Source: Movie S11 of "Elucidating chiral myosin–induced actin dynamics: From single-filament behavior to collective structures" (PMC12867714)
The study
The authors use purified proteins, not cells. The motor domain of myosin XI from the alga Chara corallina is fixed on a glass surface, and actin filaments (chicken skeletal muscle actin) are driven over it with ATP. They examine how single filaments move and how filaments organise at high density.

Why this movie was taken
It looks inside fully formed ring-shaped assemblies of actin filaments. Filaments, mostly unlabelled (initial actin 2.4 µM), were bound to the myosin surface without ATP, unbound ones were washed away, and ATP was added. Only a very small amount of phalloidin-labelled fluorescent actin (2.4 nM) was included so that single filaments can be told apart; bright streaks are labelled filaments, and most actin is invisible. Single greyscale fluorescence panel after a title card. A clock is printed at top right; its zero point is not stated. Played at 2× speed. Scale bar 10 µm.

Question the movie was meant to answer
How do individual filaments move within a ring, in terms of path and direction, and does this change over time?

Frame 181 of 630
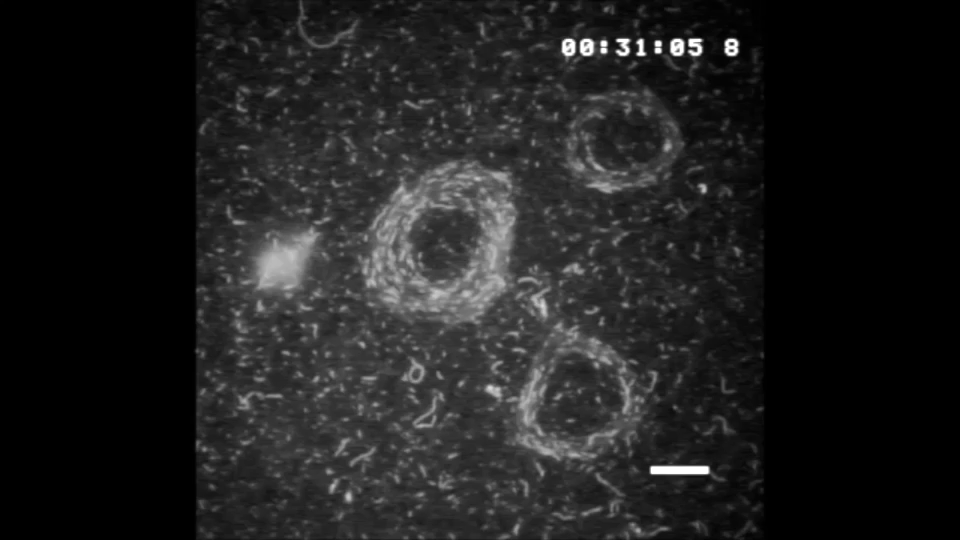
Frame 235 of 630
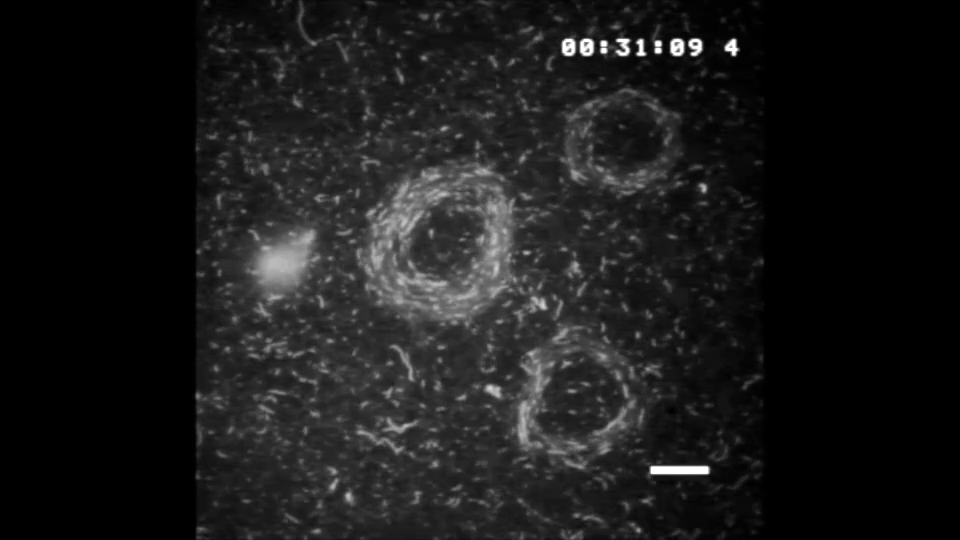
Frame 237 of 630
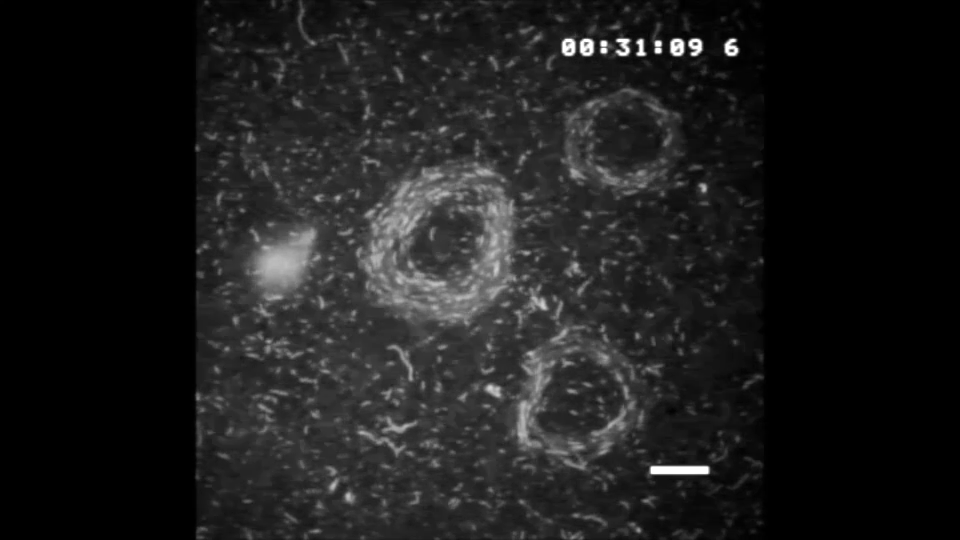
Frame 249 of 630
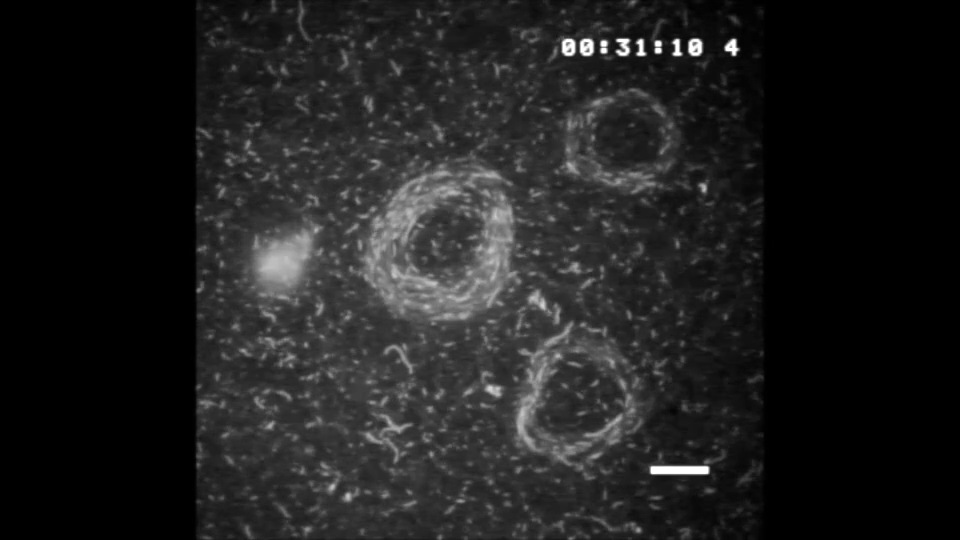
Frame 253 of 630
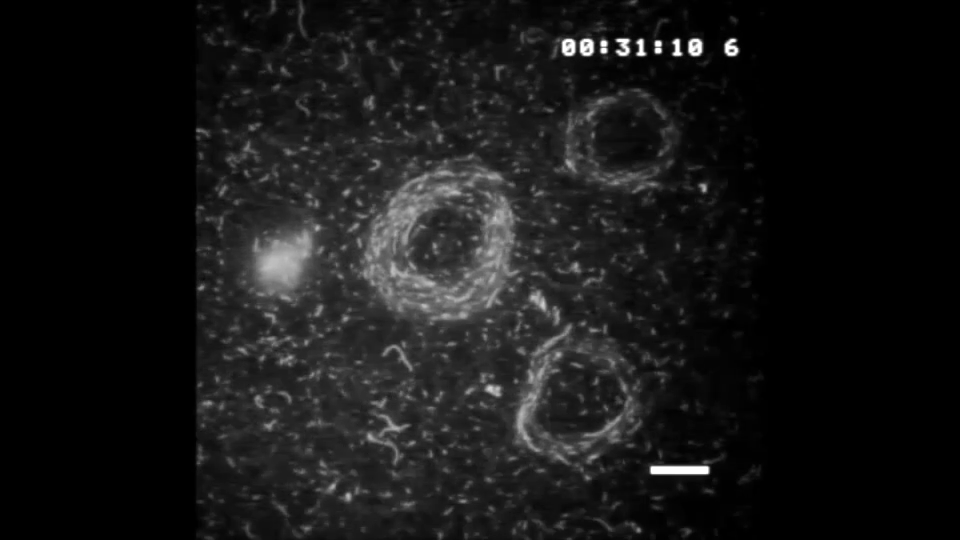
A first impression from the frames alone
Three separate rings share one sense of circulation, with a radius close to the average curvature of nearby free filaments. Seen: all three bands circulate clockwise as viewed for the whole 30 s, at about 1.5-1.6 µm/s, and stay in place. My earlier tracking gave short filaments outside the bands a mean clockwise curvature equal to a circle of about 7 µm radius, close to the 7-10 µm mid-band radius of the rings. Collisions alone should set each ring's sense at random, and three agreeing by chance has a 1 in 4 probability, so the rings alone are weak evidence; the matching single-filament bias strengthens it. Inference: the motor gives each filament a small built-in turn, and crowding turns that into a ring whose sense, and perhaps size, it sets.

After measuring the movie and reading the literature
Actin rings all turn clockwise, as filaments do
All 39 actin rings we could score in four movies turned clockwise, the way single filaments veer on this motor, which is the source paper's main result; the one detail not found there is that, in this movie, filaments beside the rings veer about half as sharply as in a separate sparse assay.

What could not be tested comes first. No movie I opened changes the motor, ATP or motor density, so I can show that rings and filaments share a sense, not why. The causal step rests on the paper.

When myosin XI from Chara pushes actin across glass, each filament veers to one side. The first reader saw three rings in Movie S11 all circulating clockwise, noticed that nearby filaments curve clockwise too, and proposed that the motor's turn sets the rings' sense and perhaps size.

The observation holds. Three of three bands move clockwise for 30 s at about 1.5-1.65 µm/s, with mid-band radii of 8.0-9.9 µm; a minority of filaments run the other way, and net motion fades at the outer fringe of two rings. Filaments outside the bands turn clockwise by 7.9 deg/µm on average (1,373 track fragments), a 7.3 µm radius, and equally so more than 4 µm away; about a third turn the other way. The tracker recovers 16-17 deg/µm in sparse Movie S1, where the paper reports 18, and flips sign on mirroring.

Ring sense repeats: 9/9 in S2, 20/20 in S3, 7/7 in S12, so 39/39 with S11. The scoring is weaker in S2, where sampling is coarse, and in S12; two of my control circles overlapped ring bands. Rings sharing a chamber are not fully independent.

This is the source paper's central claim: clockwise filaments, absent with skeletal myosin II, clockwise rings seen from the objective side, ring curvature compared with filament curvature, smaller rings at higher motor density, and matching simulations. S11 is Fig. 3E. Size is less secure than sense: three rings in one field differ by 25% in radius, and villin shrinks rings with the same motor.

One detail I did not find, though the SI figures were not viewed as images. The paper compares rings with sparse-assay filaments (radius near 3.2 µm). Filaments beside the S11 rings turn half as sharply, nearer the mid-band (5.8-7.2 deg/µm). S12, with larger rings, gave 2.8-4.3 deg/µm outside them and 5.4-6.2 in the holes, with wide errors and an in-band check that read low, so it is inconclusive. Crowding could straighten paths, as in FtsZ simulations. But S11 filaments also move at half the S1 speed, and low motor density alone lowers curvature. These movies cannot separate the two.

Verdict: real, sense correctly interpreted, size link only suggestive, already published as the paper's main finding; low interest.

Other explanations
1. Chance agreement of sense: 39/39 rings; if only whole fields were independent, 4/4, which alone has a 1 in 8 chance. Together with the single-filament bias and the paper, about 0.01.
2. Non-chiral rings from bundling, as with fascin: the source paper says those rotate both ways with no preference; I did not open that paper; about 0.03.
3. Mirrored image: changes the name of the sense, not the agreement. The paper states clockwise from the objective (myosin) side; not independently checkable.
4. Guidance of free filaments by rings: against, same bias more than 4 µm away and bias without rings in S1. Guidance by unlabelled actin between rings is untested.
5. Lower curvature in S11 than S1: (a) crowding straightens paths, 0.45; (b) another preparation, motor density or chamber age: Fig. 1D gives about 9 deg/µm at 0.11 µM, and speed is also halved (1.45 versus 3.3 µm/s), 0.4; (c) tracking or filament-length effect, 0.15. The deciding test, sparse and dense filaments in one chamber type and preparation, cannot be run on these movies.

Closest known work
PMC12867714 (source, opened): same motor, rings, sense, mechanism and size argument. It uses sparse-assay curvature; what is left is only the in-chamber curvature in S11.
PMC10709145 (Nat Phys 2023, FtsZ; opened at passages), nearest outside paper: clockwise-biased curved filaments form chiral rings at intermediate density; in simulation filament curvature falls with density; ring diameter rises with density in simulation and experiment. Differs: treadmilling FtsZ on a membrane, rings of micrometre scale. What would be left as new is the same straightening in a myosin-driven actin system, not shown here.
PMC10374968 (abstract in search only): Drosophila Myo1D drives actin in leftward circles; no rings in the abstract.
PMC10646037 (abstract in search only): myosin IC rotates gliding actin about its axis; no rings in the abstract.

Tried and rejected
Ring guidance as the source of the bias: no change with distance. Change within S11: 7.35 versus 7.0, none. Crowded tracking as the source of the low value: not supported by the overlay.
Measurements against or weak: (i) S12 outside rings +2.8 (0.3-5.3, 55% clockwise, n = 196) or +4.3 (1.8-6.8, n = 151) by threshold; holes +5.4 (0.95-9.5) and +6.2 (2.7-9.7); ring mid-band 4.9. In-band check gave 2.95 (1.7-4.2) against about 3.8 expected, so the S12 tracker may read low. (ii) S2 ring correlations decay by the second lag, several peaks fall at or just below zero, speeds are unreliable; sense rests on the forward-backward asymmetry at lags 1-2 (0.40-0.82; control -0.04, 0.06). At lag 3 one ring (0.05) is below the control (0.12). (iii) S12 lag-1 asymmetry is small (0.08-0.29) and one ring equals its control (0.07); at lag 3 it is 0.39-0.60 against 0.19. (iv) My control circles in S12 and S3 overlapped ring bands, so only the S2 control is clean; one circle per movie. A mirrored ring-scoring control was not run. (v) One combined script returned nothing and was rerun in parts.

